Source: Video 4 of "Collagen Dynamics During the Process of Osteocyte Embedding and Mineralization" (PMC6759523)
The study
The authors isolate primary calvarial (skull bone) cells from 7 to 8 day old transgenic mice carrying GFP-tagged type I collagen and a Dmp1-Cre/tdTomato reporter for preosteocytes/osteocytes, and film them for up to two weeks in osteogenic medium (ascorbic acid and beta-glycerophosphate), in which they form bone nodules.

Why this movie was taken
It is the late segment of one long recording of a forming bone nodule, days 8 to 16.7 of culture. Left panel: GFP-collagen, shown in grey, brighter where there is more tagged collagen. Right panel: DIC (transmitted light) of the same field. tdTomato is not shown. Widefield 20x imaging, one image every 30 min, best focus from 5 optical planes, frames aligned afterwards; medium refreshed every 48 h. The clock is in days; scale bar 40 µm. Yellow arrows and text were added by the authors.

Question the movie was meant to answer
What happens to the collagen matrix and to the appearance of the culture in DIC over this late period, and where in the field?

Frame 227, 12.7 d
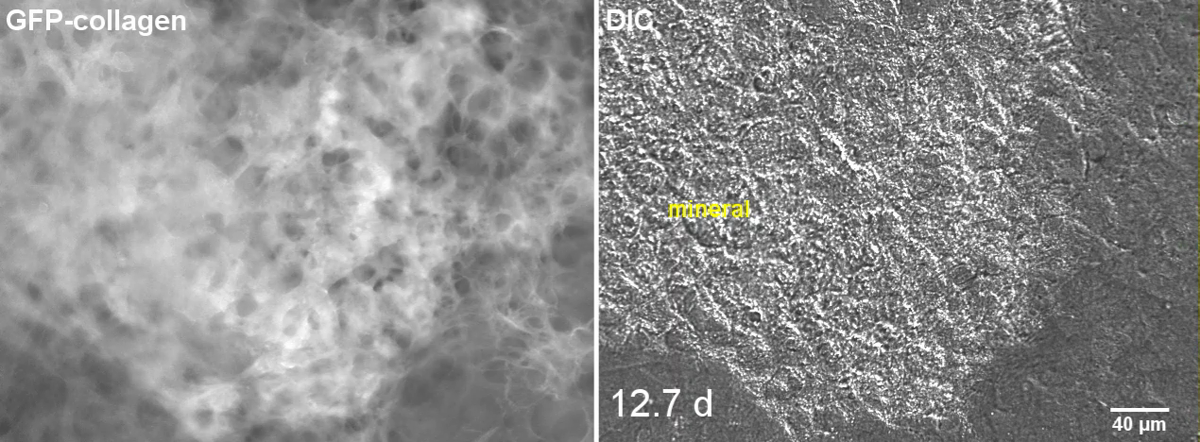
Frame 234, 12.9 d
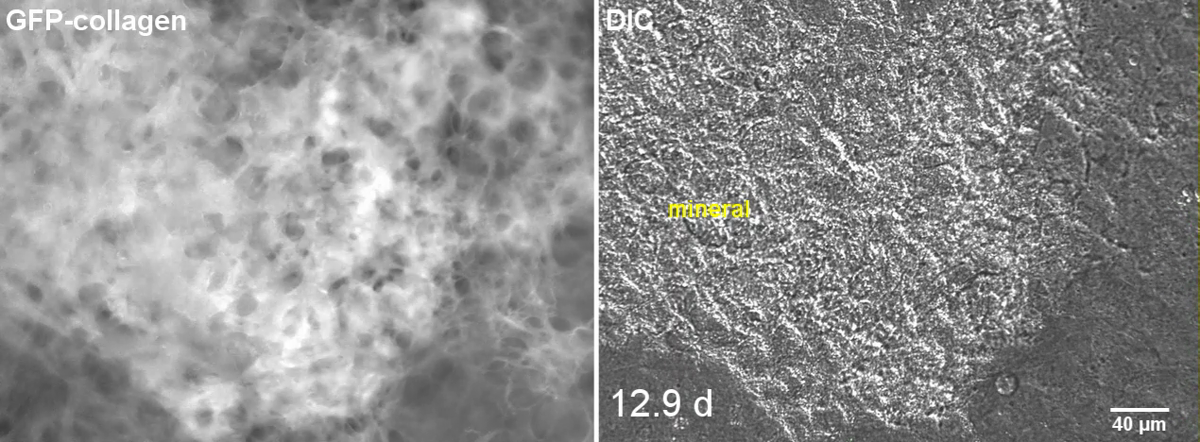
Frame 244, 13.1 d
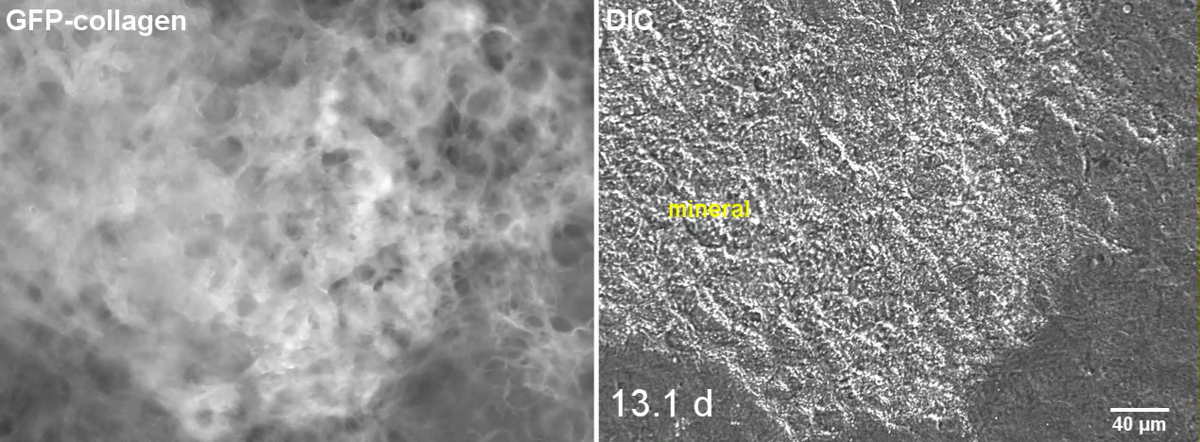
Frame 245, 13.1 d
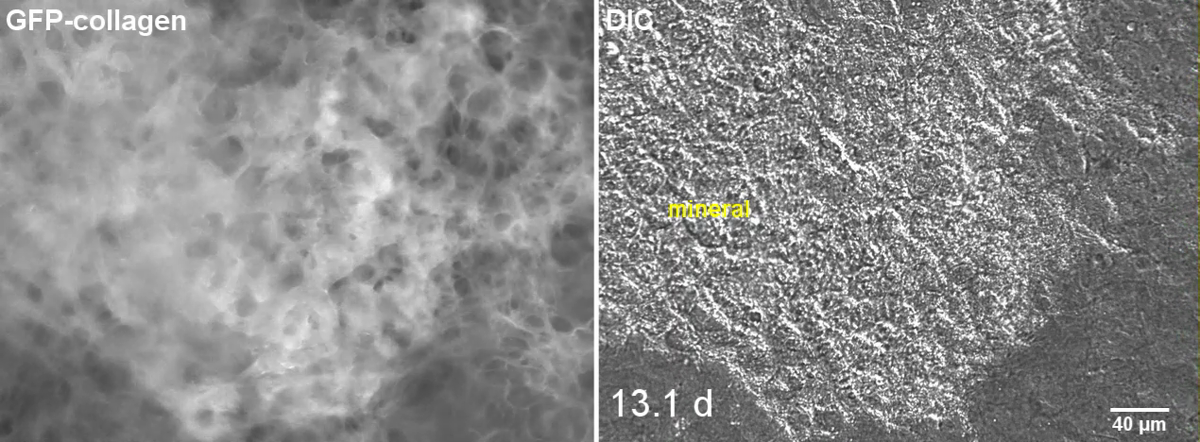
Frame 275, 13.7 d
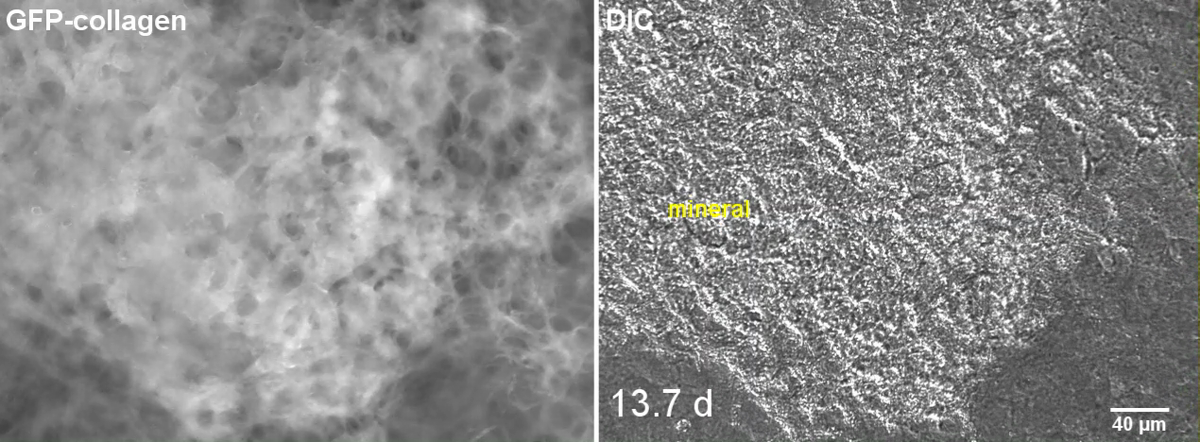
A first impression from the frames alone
A bright collagen band forms where the mineral front finally stops. Frames: from about 12.7 to 13.5 d, GFP-collagen gathers into a diagonal band running from the nodule to the edge of the view, and the band becomes more distinct to 16.7 d. By panel position it lies close to the final mineral border: coarse grains on the nodule side, smooth DIC with collagen mesh on the other. Inference: the stopping line may be a structural boundary rather than only an exhausted phosphate supply. Cells at the edge might condense or tension collagen there, or a stiff mineral margin might make neighbouring cells pull fibres against it. The reverse, with the band directing mineral, is also possible. The notes treat the border as mineral following matrix and do not mention a cord at the stopping line.

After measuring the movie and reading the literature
Collagen strip predates the mineral that buries it
In one forming bone nodule, a bright collagen strip near the final mineral edge existed days before mineral reached it, sharpened further at its outer end, and was then covered by mineral, so it did not arise because the mineral had stopped there.

Limits first: this is one band in one field. Depth, force and mineral chemistry cannot be tested in these files, and the registration of the two panels could not be proved.

The first reader saw a collagen band gather from about 12.7 d where mineral finally stops, and proposed that the arrested margin might make cells pull collagen there.

The band exists, as a true ridge in two of three segments; the third is only the nodule's edge. The timing is half right. In the middle the ridge is half formed by frame 85, before day 10, and flat from about frame 205. In the outer segment it also starts early, but gains about 40% of its final height between frames 229 and 271, around the reader's window. Before day 8 a ridge appears, fades and re-forms, so it is not a permanent structure from the start.

Mineral reaches the band at frame 245 in the middle and 324 in the outer segment, 3 to 5 days after the ridge is half formed. It then passes the crest in 8 of 8 bins; the six reliable ones give 12-27 um. Two of three other borders are plain steps and the third has a faint bump. In Movie 7, the one independent test, a cord again precedes mineral, and mineral spreads on both sides of it. Thus 'collagen first' repeats 1 of 1 and 'band at the limit' 0 of 1.

Arrest causing the band is therefore not supported. One point in its favour remains: the outer ridge sharpens as mineral steps into the neighbouring region. Mineral had not yet arrived or stopped there, however, and fresh medium, which the authors link to spikes in collagen area, fits the timing as well. I cannot separate these.

The late advance of mineral on the right shows sustained steps at 2 of 4 presumed medium changes; part of the second may be optical, since unmineralized regions also gain some texture. Area is level from frame 345 to the end, but the movie stops near the next expected change, so final arrest is not shown.

The best account is ordinary: mineral fills matrix made earlier, as the authors state and outline in Figure 2B. Against a simple brightness rule, a dim honeycomb mineralized while a brighter mesh did not, and brightness predicts poorly on the right (AUC 0.53-0.75). Matrix type may matter, as distinct structures in calvarial cultures suggest, but that is inference. I found no paper describing this band, within abstracts and a few opened passages.

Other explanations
1. Stiff mineral margin makes cells gather collagen (reader's mechanism): about 10%. Against: the middle ridge is complete before mineral arrives, and its crest stays within 1-2 px from frame 140. For: the outer ridge sharpens just as mineral steps into the neighbouring region after frame 234, and its crest drifts about 6 px, with an unstable width of 16-39 px. But mineral had not yet reached or stopped at that segment (frame 324), and fresh ascorbate at a medium change would give the same timing. No force test.
2. Fresh medium drives the late collagen gain: about 40% for the outer segment. Fig. S1A shows GFP-collagen area spikes near 12.9 and 14.8 d. Against: the gain persists, unlike a spike, and no similar gain follows frame 326.
3. Supply limits the late mineral advance: about 50%, compatible with the best explanation. Sustained steps at 2 of 4 presumed medium changes (234, 326: 99th and 97th percentile of all frames); none at 142 (27th); a transient rise at 42 that reversed. The change times match Fig. S1 spikes and steps but are not marked in the movie. Texture in the core is level, but the void rises from about 15 to 17.6 and the mesh from 12 to 15.7 at frame 326, so part of that step may be optical.
4. Band is a wall to mineral: about 5%; mineral passes it and 2 of 3 other borders lack a ridge.
5. Focus or registration artefact for the band itself: about 10%. GFP jumps of 5-11 grey levels at such frames against a median near 1; profile-normalized ridges persist.

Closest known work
Nearest, opened: PMC6759523 (source). Same: mineral follows condensed nodule collagen formed earlier, and Fig. 2B shows this border. Different: no account of this strand, of its order against mineral, or of its late outer sharpening. Opened in passages: PMC9850442, primary calvarial 2D cultures with distinct mineralized and unmineralized collagen structures; supports matrix type mattering, but no band at a moving mineral border in what I read. Abstract openings only: PMC8079399 (cell alignment under a fixed boundary in collagen) and PMC11235081 (collagen structure and mineral on bone paper). Left as new: one local case of a strand that precedes mineral and is buried, plus an unproved stepwise mineral advance.

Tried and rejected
Whole band forming at 12.7-13.5 d: rejected for the middle segment, kept in part for the outer. Band as the exact mineral limit: rejected, subject to registration. Ridge as a general border feature: absent at 2 of 3 other borders and not the limit in Movie 7. Cross-correlation to register panels: broad maximum, uninformative. Brightness as sufficient predictor on the right: weak. Steps at every medium change: 2 of 4 only. My first version said that late sharpening was modest and that Movie 7 had been judged by eye; both are corrected by checks.

